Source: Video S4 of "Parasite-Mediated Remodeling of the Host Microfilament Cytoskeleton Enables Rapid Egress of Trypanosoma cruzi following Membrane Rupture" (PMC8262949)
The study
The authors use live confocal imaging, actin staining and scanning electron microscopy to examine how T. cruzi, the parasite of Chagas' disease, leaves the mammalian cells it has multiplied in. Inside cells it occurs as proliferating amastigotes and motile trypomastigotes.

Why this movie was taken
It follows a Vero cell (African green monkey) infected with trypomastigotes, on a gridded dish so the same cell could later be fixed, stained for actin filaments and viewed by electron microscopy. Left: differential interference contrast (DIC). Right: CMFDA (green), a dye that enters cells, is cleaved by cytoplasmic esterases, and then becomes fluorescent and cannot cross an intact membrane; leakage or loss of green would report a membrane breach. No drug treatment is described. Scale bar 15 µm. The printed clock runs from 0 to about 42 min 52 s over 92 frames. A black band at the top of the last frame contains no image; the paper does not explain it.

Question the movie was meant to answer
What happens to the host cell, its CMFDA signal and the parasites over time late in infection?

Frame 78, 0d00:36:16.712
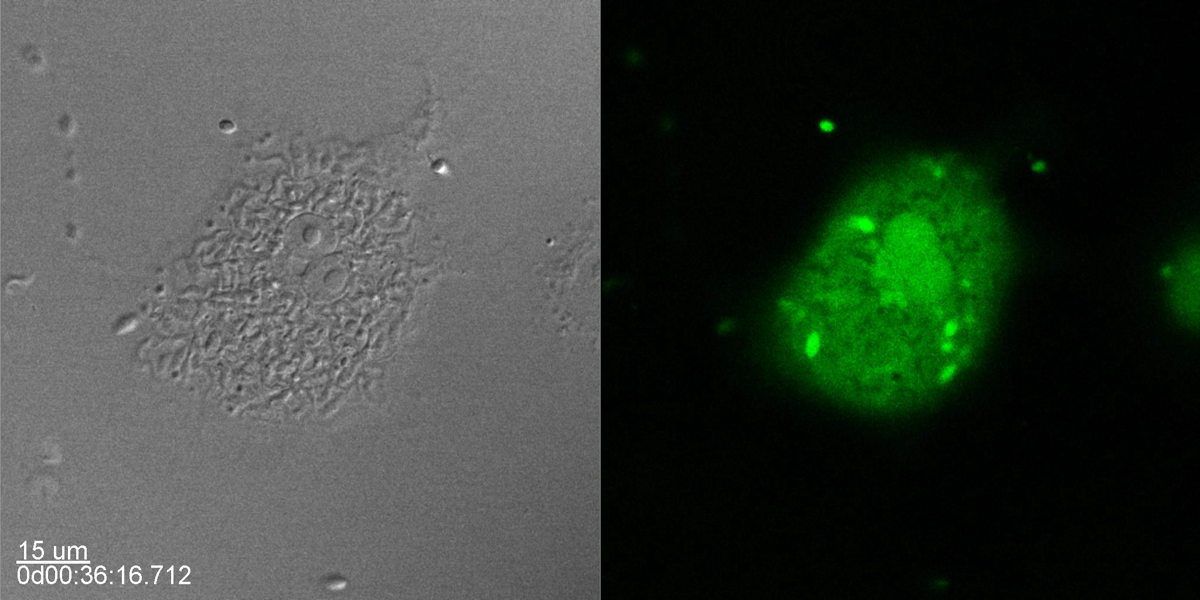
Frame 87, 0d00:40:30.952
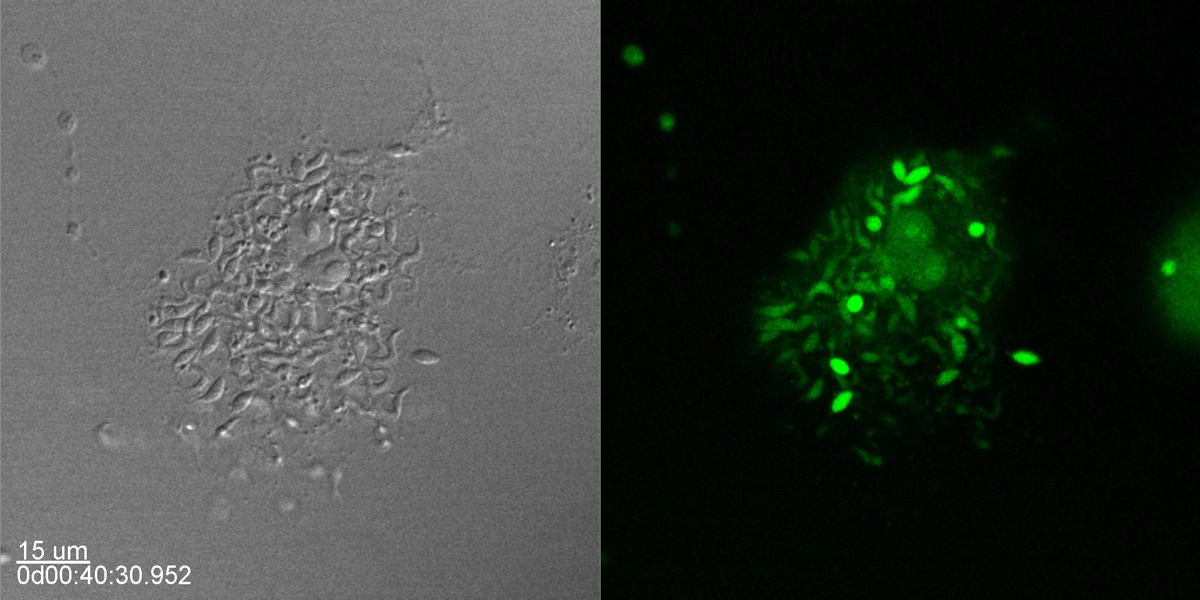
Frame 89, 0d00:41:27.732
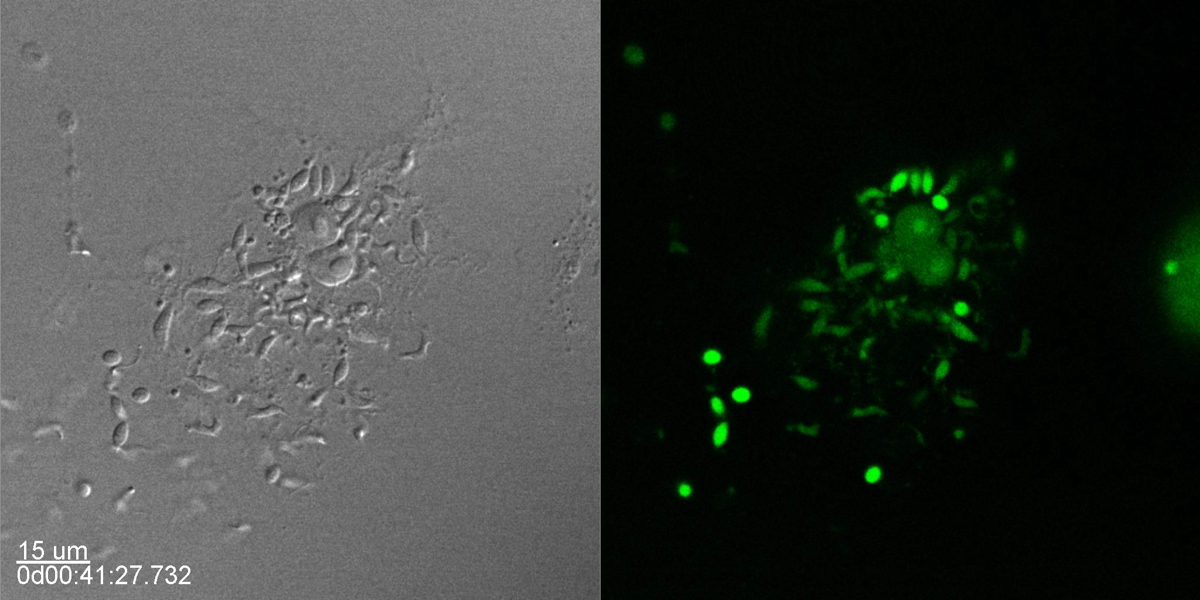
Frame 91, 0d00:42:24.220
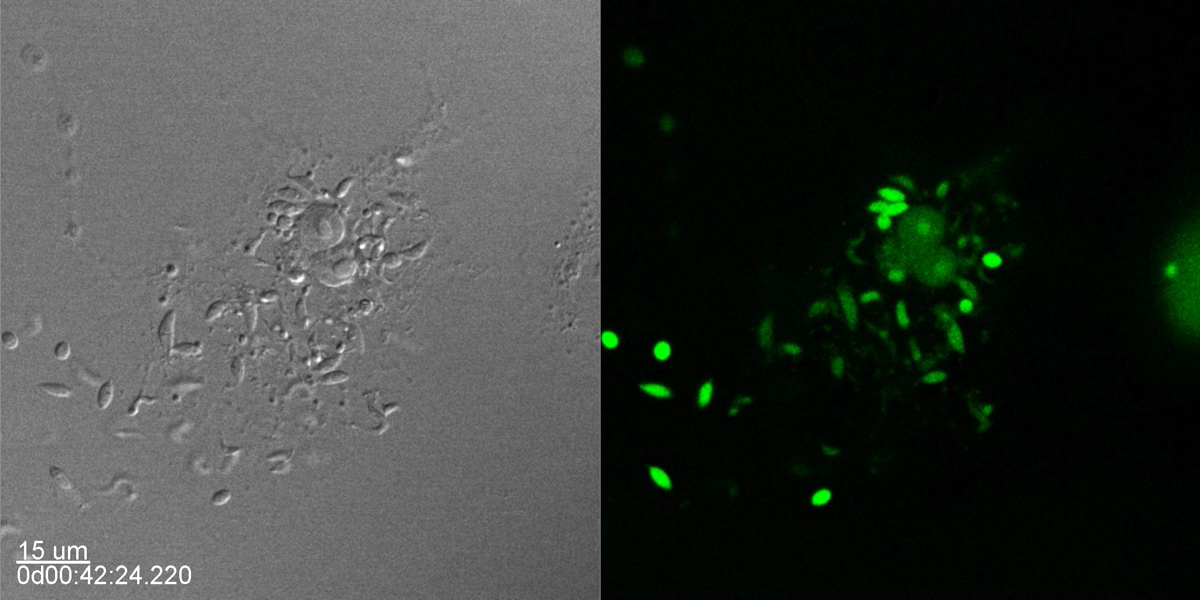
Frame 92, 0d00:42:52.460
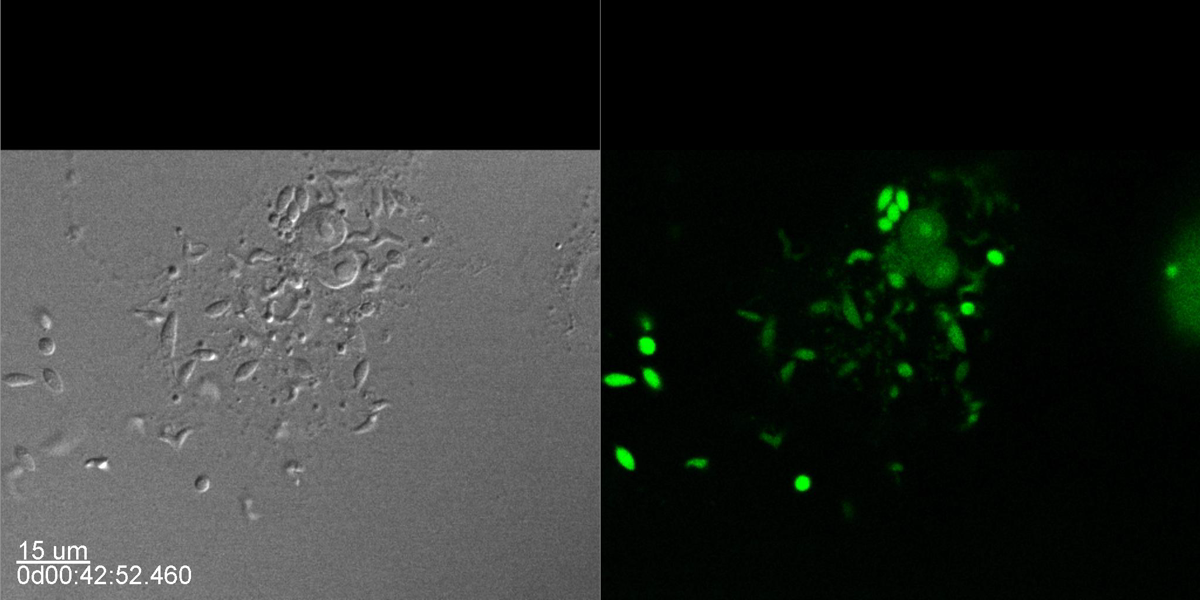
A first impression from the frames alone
Parasite packing loosens across the host while most cytosolic dye is still inside. Seen: at 40:02 (frame 86) the DIC profiles, which had been a dense fine tangle at 39:06, are larger, more curled and more separated over much of the host. A rounded bulge at the lower margin holds tightly curled parasites. The cytosol has lost only about a fifth of its CMFDA, and by frame 87 about three quarters is gone. Inference: host volume or cortical stiffness may change just before or as the membrane opens, for example by water influx, cortex relaxation or detachment of membrane from cortex, which would give the trypomastigotes room to coil. This would separate a mechanical step from the permeability step. A focus change could exaggerate the DIC difference, and both steps could follow one tear within the 28 s gap.

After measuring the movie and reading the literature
Parasites look sharper as the cell tears
Parasites inside the infected cell suddenly stand out more sharply while much of the dye is still inside, but their spacing hardly changes and dye already appears outside at the tear, so in this cell it most likely marks the opening of the rupture and not an earlier mechanical step.

Untested first: at one frame per 20-28 s, without a membrane marker or 3D data, nobody can say from these movies what comes first within seconds, or why contrast changes.

A host cell packed with Trypanosoma cruzi trypomastigotes keeps its dye for 40 minutes and then bursts. One frame before the obvious burst (86) the first reader saw looser parasites with most dye inside and proposed a mechanical step before opening.

Part of this is real. In this one cell DIC contrast jumps at frame 86, 3-6 SD and beyond all 85 earlier frames, at an ordinary focus state. A bulge of curled parasites appears at the lower margin. Loosening is not confirmed: texture scale stays in its earlier range, although the same measure finds the dispersal at 87-89. One lower-left region hints at coarsening.

The order speaks against the proposal. In frame 86 dye is already down 17% in the lower cytosol and 9% over the nucleus, most near the bulge. With all textured area excluded, green has risen just outside the lower edge, slightly but beyond the preceding 12 frames, and not above, left or right. Figs. 4B and 5 place the rupture and the actin gap on this side. I infer that frame 86 shows an open, local breach (about 80%).

The other movies mostly agree. Contrast jumps with much dye left in 5 of 5 cells counting this one. In 4 of 5 the first excess coincides with dye loss, exit or propidium iodide entry; parasites are visibly outside in 3 of 5. S3 goes the other way: one frame before visible exit, two of three regions rise 6-11% (z 3.5 and 4.4) with no dye loss. The neighbour signal peaks in that frame too, so focus may be to blame, but an early step there is not excluded.

Cause is unsettled. Cytosol loss should make parasites more visible (established optics), but S7 gains a third in contrast with 3% dye loss, within its noise, and in S4 the upper cell sharpens without measurable loss. Relaxation, thinning or fast solute exchange may add to it (inference).

The authors already describe an abrupt refringence change at egress in Fig. 2. Host swelling before opening is known for Plasmodium gametocytes. What remains is a measurement of a known sign of rupture in five cells: low interest.

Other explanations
1. Mechanical or osmotic step before opening (reader's idea), about 12%. For: cell-wide change; upper S4 dye intact; S3 frame 64. Against: in S4 nothing exceeds range at 84-85 and signs of leak share frame 86; no spacing or area change; 4 of 5 movies pair the rise with opening. A step of seconds cannot be excluded.
2. Water influx with membrane still sealed, about 4%. For: a 9-17% fall could be dilution. Against: loss is graded, green appears outside, area is not beyond focus variation (56,330 vs 54,624 px).
3. Focus alone, about 4%. For: S3 frame 64 shows focus can move with contrast; a sub-micrometre change of this one cell is not monitored by the neighbour. Against: 85 earlier S4 frames with large focus wander never reach this contrast; external green.
4. Bleaching or lamp: rejected, neighbour goes 81 to 84 as the host falls.
5. Chance parasite motion: could make the bulge alone, not the cell-wide contrast.

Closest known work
PMC8262949 (opened): nearest; same cell and the same refringence change at rupture. What is left as new is only the measurement: contrast rises while much dye remains, without measurable loosening in S4, and frame 86 as the opening frame.
PMC5824807 (opened, passages): Plasmodium berghei gametocytes, host swelling before vacuole rupture and pore opening, by high-speed DIC. Same: a staged sequence; differs: red cell, vacuole, swelling seen directly.
PMC3117855 (opened, passages): refractive index redistribution in malaria-infected red cells with egress blocked. Same: index as readout; differs: drug-arrested red cells.
PMC10128032, PMC8787462, PMC13228002: search openings only, not opened.

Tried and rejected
Focus as sole cause in S4. Spacing change: null at 86, positive at 87-89. In other movies texture scale is mixed: S2 f41 z 2.3-3.3, S3 f65 z 1.8-4.3 but f66 -0.5 to 0.9, S7 -0.6, S8 -2.1, so some real spreading in S2 and S3 is not excluded. DIC extent 85,926 vs 83,451±4,340 px, confounded by contrast. First external-green test included the bulge; repeated without textured area, the rise shrinks from 2.5 to 1.1 grey levels but stays. My first statement that no movie showed contrast before dye loss or exit was too strong: S3 frame 64 goes against it. Scan-direction or in-frame timing as cause of graded dye loss was not separable. S8 is a weak control: its non-cell DIC also rises 9.2 to 9.9.

